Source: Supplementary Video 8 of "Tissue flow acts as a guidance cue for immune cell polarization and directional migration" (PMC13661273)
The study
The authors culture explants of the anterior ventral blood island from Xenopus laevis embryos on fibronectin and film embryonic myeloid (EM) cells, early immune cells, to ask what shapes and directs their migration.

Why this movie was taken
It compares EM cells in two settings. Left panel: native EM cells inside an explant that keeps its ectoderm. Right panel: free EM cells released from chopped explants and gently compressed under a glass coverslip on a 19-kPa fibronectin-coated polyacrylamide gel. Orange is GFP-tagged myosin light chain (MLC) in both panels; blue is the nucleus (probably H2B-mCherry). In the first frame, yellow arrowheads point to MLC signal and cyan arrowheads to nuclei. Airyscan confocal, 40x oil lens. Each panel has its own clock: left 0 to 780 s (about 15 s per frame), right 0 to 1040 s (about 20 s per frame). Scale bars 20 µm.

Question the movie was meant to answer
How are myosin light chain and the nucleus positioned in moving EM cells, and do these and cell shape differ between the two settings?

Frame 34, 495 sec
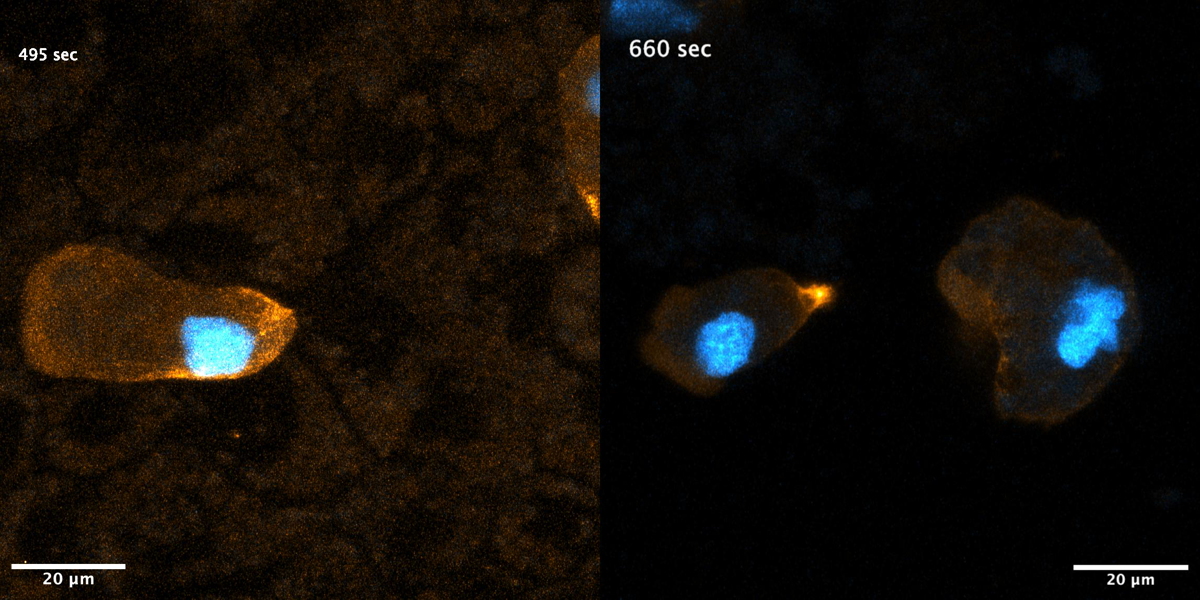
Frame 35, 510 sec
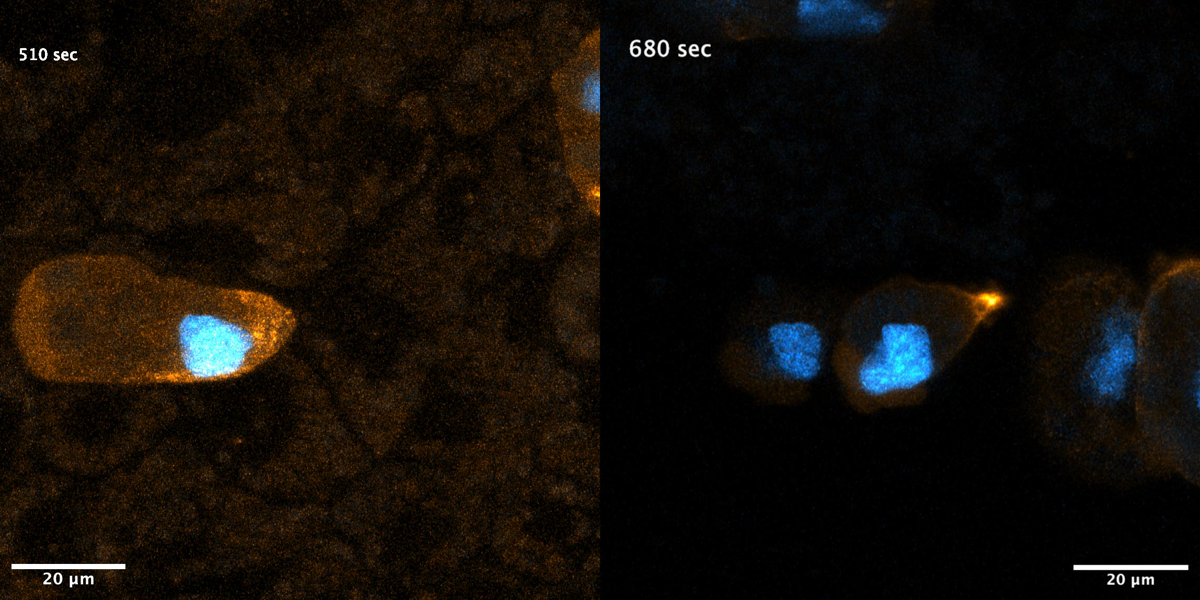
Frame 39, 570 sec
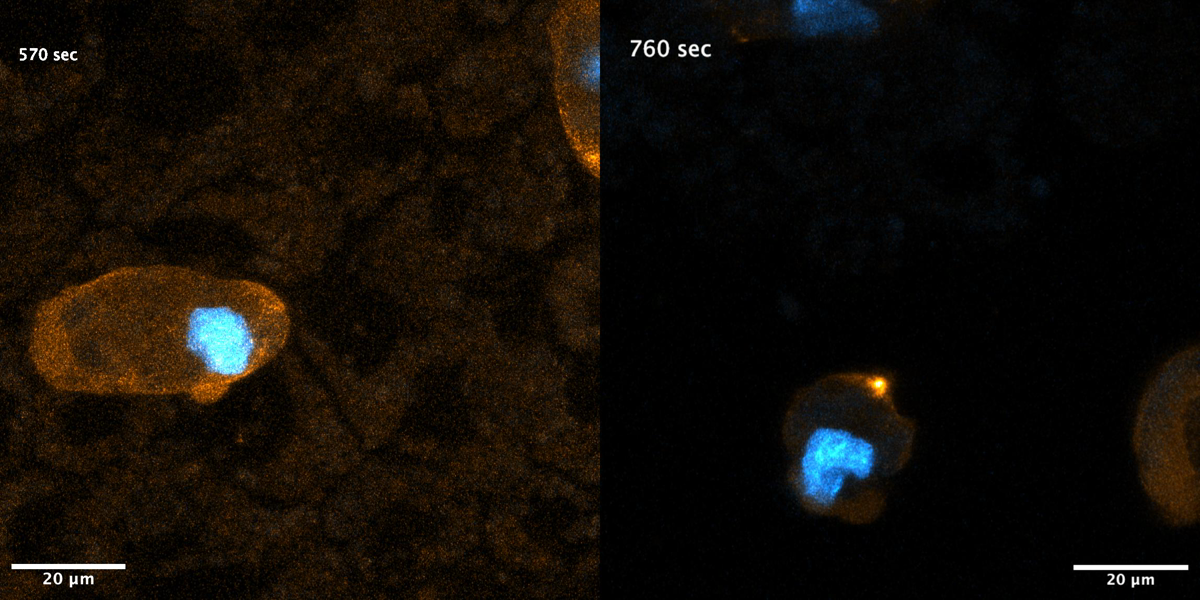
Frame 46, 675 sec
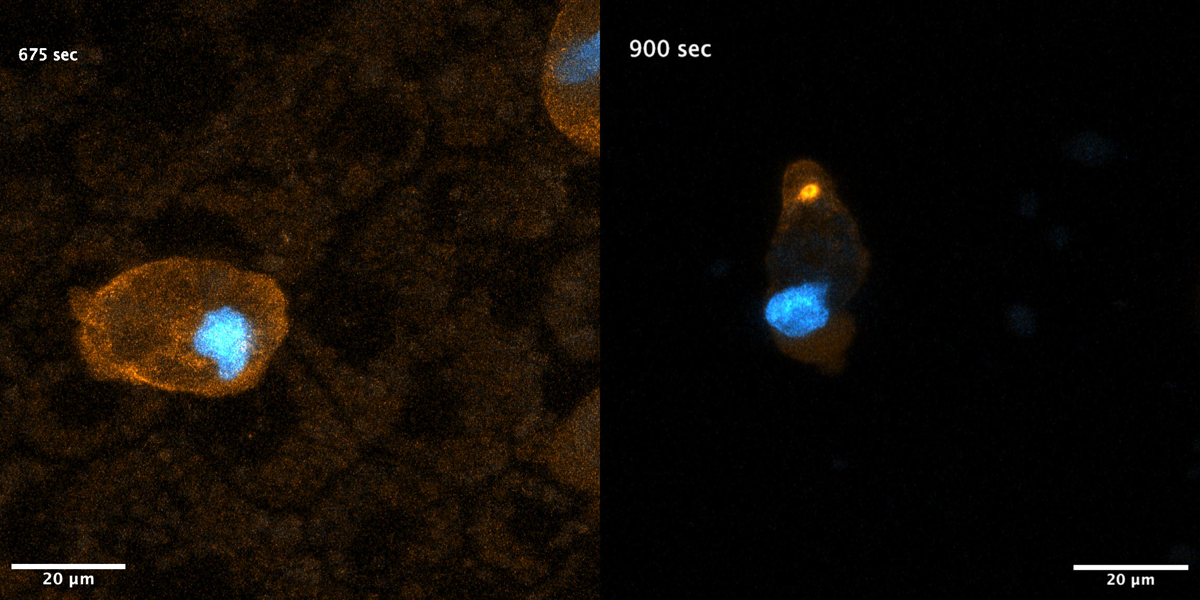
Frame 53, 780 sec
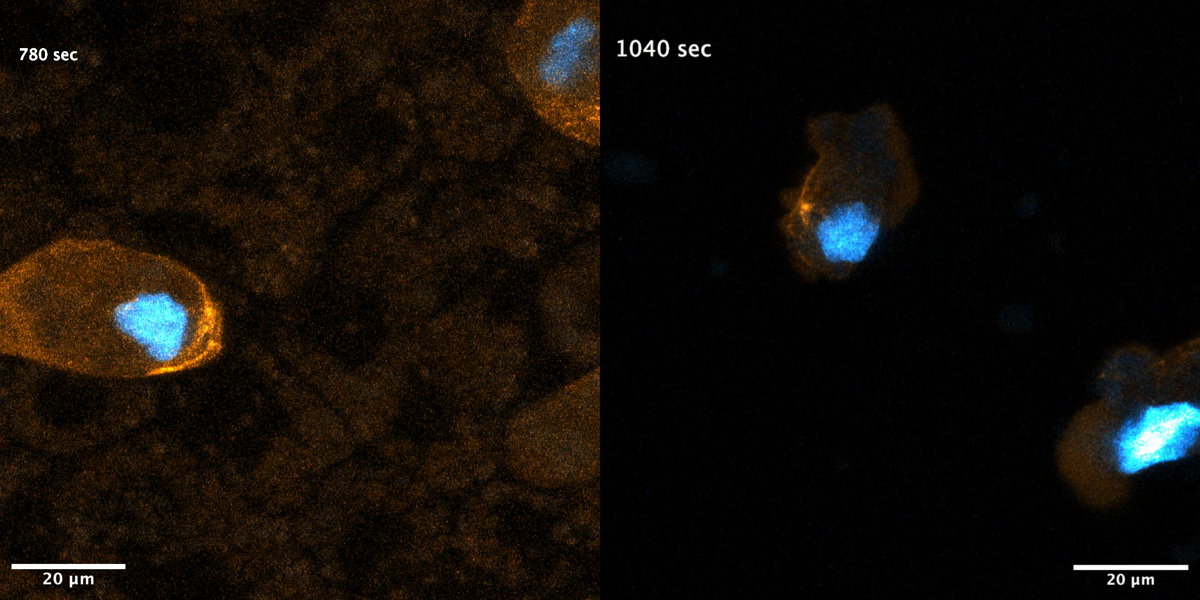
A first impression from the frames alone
A compact MLC focus leaves the cell edge, then opens into internal strands and a ring-like mesh. Frames: at 880-900 s (right clock) the bright MLC spot no longer sits on the outline, because membrane and diffuse cytoplasm extend beyond it, and at 900 s it looks slightly ring-shaped. At 920-940 s it splits into looped strands. At 980 s it is a punctate mesh, at 1000 s a loop several micrometres across, and at 1040 s a small focus with radiating strands on the flank beside the nucleus. Knowledge: when membrane detaches from cortex, the old cortex can stay behind inside the bleb and is usually dismantled. Inference: a whole contractile rear may have been stranded inside the cell, then relaxed or unravelled instead of simply dissolving, and been partly reused as a new flank cortex. This offers a way for a rear to end its own life. A tilted cortical cap seen face-on is the main alternative.

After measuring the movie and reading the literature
A migrating cell's contractile rear spreads, then refocuses
In one squeezed frog immune cell that turned back, the tight myosin spot at its rear left the cell's outline, spread into a loose mesh and regrouped on the cell's side within about two minutes; whether it was inside the cell or only on its upper or lower surface cannot be told.

Three tests that would settle this cannot be run on the released movies: optical sections, a membrane or actin marker, and photoconversion. What follows is one event in one cell.

Embryonic frog myeloid cells squeezed under glass carry a compact myosin spot at the tail. The first reader saw it leave the edge, open into internal strands and a ring, and suggested that a whole contractile rear was stranded and partly reused.

The sequence is there. For 44 frames the brightest myosin lies 1.9-4.2 µm from the outline; from 920 to 980 s it lies 5.1-8.6 µm in. Concentrated signal falls to about 15% of its 900 s level, the lowest of the movie, then recovers by 1020 s as a flank patch. Strands, a punctate patch and a loop are visible. The start is later than claimed, and no ring is seen at 900 s.

It coincides with a reversal. Against fixed debris the cell runs until 880 s, halts at 900-920 s and turns back, while blebs surround its old rear. Which came first is not resolved at 20 s.

'Internal' is untested. In frames 24 and 35 the stage moved during acquisition, leaving displaced copies of the cells; one copy has a nucleus but no myosin focus. The panel is therefore a z-projection, in line with the 1-µm stacks in the Methods, and myosin on the upper or lower surface would look internal. Similar loops appear in two cells of Video 5, and strands lie at bleb bases in the second compressed cell.

The likeliest account is a surface cap that spreads under blebbing membrane and regroups during reversal. Evidence against a general rule: in about seven earlier drops of rear myosin in the same cell, the focus never left the edge. Evidence against continuity: the brightest points at 980 and 1000 s are about 9 µm apart, though those at 980 and 1020 s are about 3 µm apart. Old and new myosin cannot be told apart.

The paper's text reports compact rear myosin, and scattering outside ectoderm, but not this sequence. Its figures could not be opened. Closest is myosin relocation in reversing HL60 cells; myosin in bleb scars and rear blebs linked to rear myosin are also known. What remains new is the visible course of a single spontaneous reversal. The authors' original z-stack, if kept, would decide between surface and interior.

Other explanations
1. Rear cortex stranded in the cytoplasm, unravelled, reused as flank cortex (about 15%). For: membrane beyond the focus at 900-940 s; brightest points at 980 and 1020 s are about 3 µm apart in the substrate frame. Against: the brightest points at 980 and 1000 s are about 9 µm apart, so continuity rests on picking among several strands; depth unknown; no identity tracking.
2. An intact cap rolls to the upper or lower surface without disassembly (about 10%). For: projection; recovery to 101k in 40 s. Against: excess falls to 15% and peak to about a third; but spreading below the threshold or incomplete z coverage could produce part of this.
3. Old focus dissolves, new myosin assembles at the flank (about 10%). For: deep minimum at 960-980 s, median up from 35 to 39, low continuity of peaks. Against: mesh remains visible between.
4. Bleaching, display change or stage jump: rejected. Signal recovers, and the jump (about 244 px, frames 45 to 46) precedes dispersal.

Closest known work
Nearest: PMC8595366 (opened): HL60 neutrophil-like cells reversed by optogenetics in channels; rear myosin light chain relocates, lagging Cdc42. Same: the myosin rear is lost on reversal. Differs: induced, 1D, measured as edge intensity; no mesh or flank route in the parts read.
PMC9037949 (opened): Dictyostelium; myosin accumulates in the actin scar beneath a new bleb within 12 s as the scar degrades. Differs: front blebs, no reuse.
PMC7588466 (opened): zebrafish germ cells; actin at bleb bases, and rear blebs likely to result from high rear myosin.
PMC4328143 (opened): stable-bleb cells; polarity kept by cortical flow, lost on drug treatment or LPA dilution.
PMC9337749 (opened): review of bleb positioning.
PMC5010735 (title and abstract only): runs and tumbles in zebrafish progenitors.
What is left as new: the visible course of one spontaneous reversal in a compressed myeloid cell, focus to mesh to flank patch.

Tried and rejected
Stage jump as cause: rejected, debris gives the shift and it precedes dispersal. The -36/-86 px and +2/-46 px shifts fitted at frames 52-53 are false matches, since debris is in the same place in frames 47, 50 and 53; substrate positions for those frames use zero shift. Single optical plane and frame averaging: rejected by frames 24 and 35. Bleaching: rejected by recovery. Ring at 900 s: not seen. Steady inward travel of the focus: withdrawn as a firm claim. The brightest point moves about 7 µm from 900 to 940 s and further by 980 s, but after 940 s it jumps between strands. Values in frames 24 and 35 are corrupted by displaced copies and not used. A formal count of all turns against edge departure was not run.

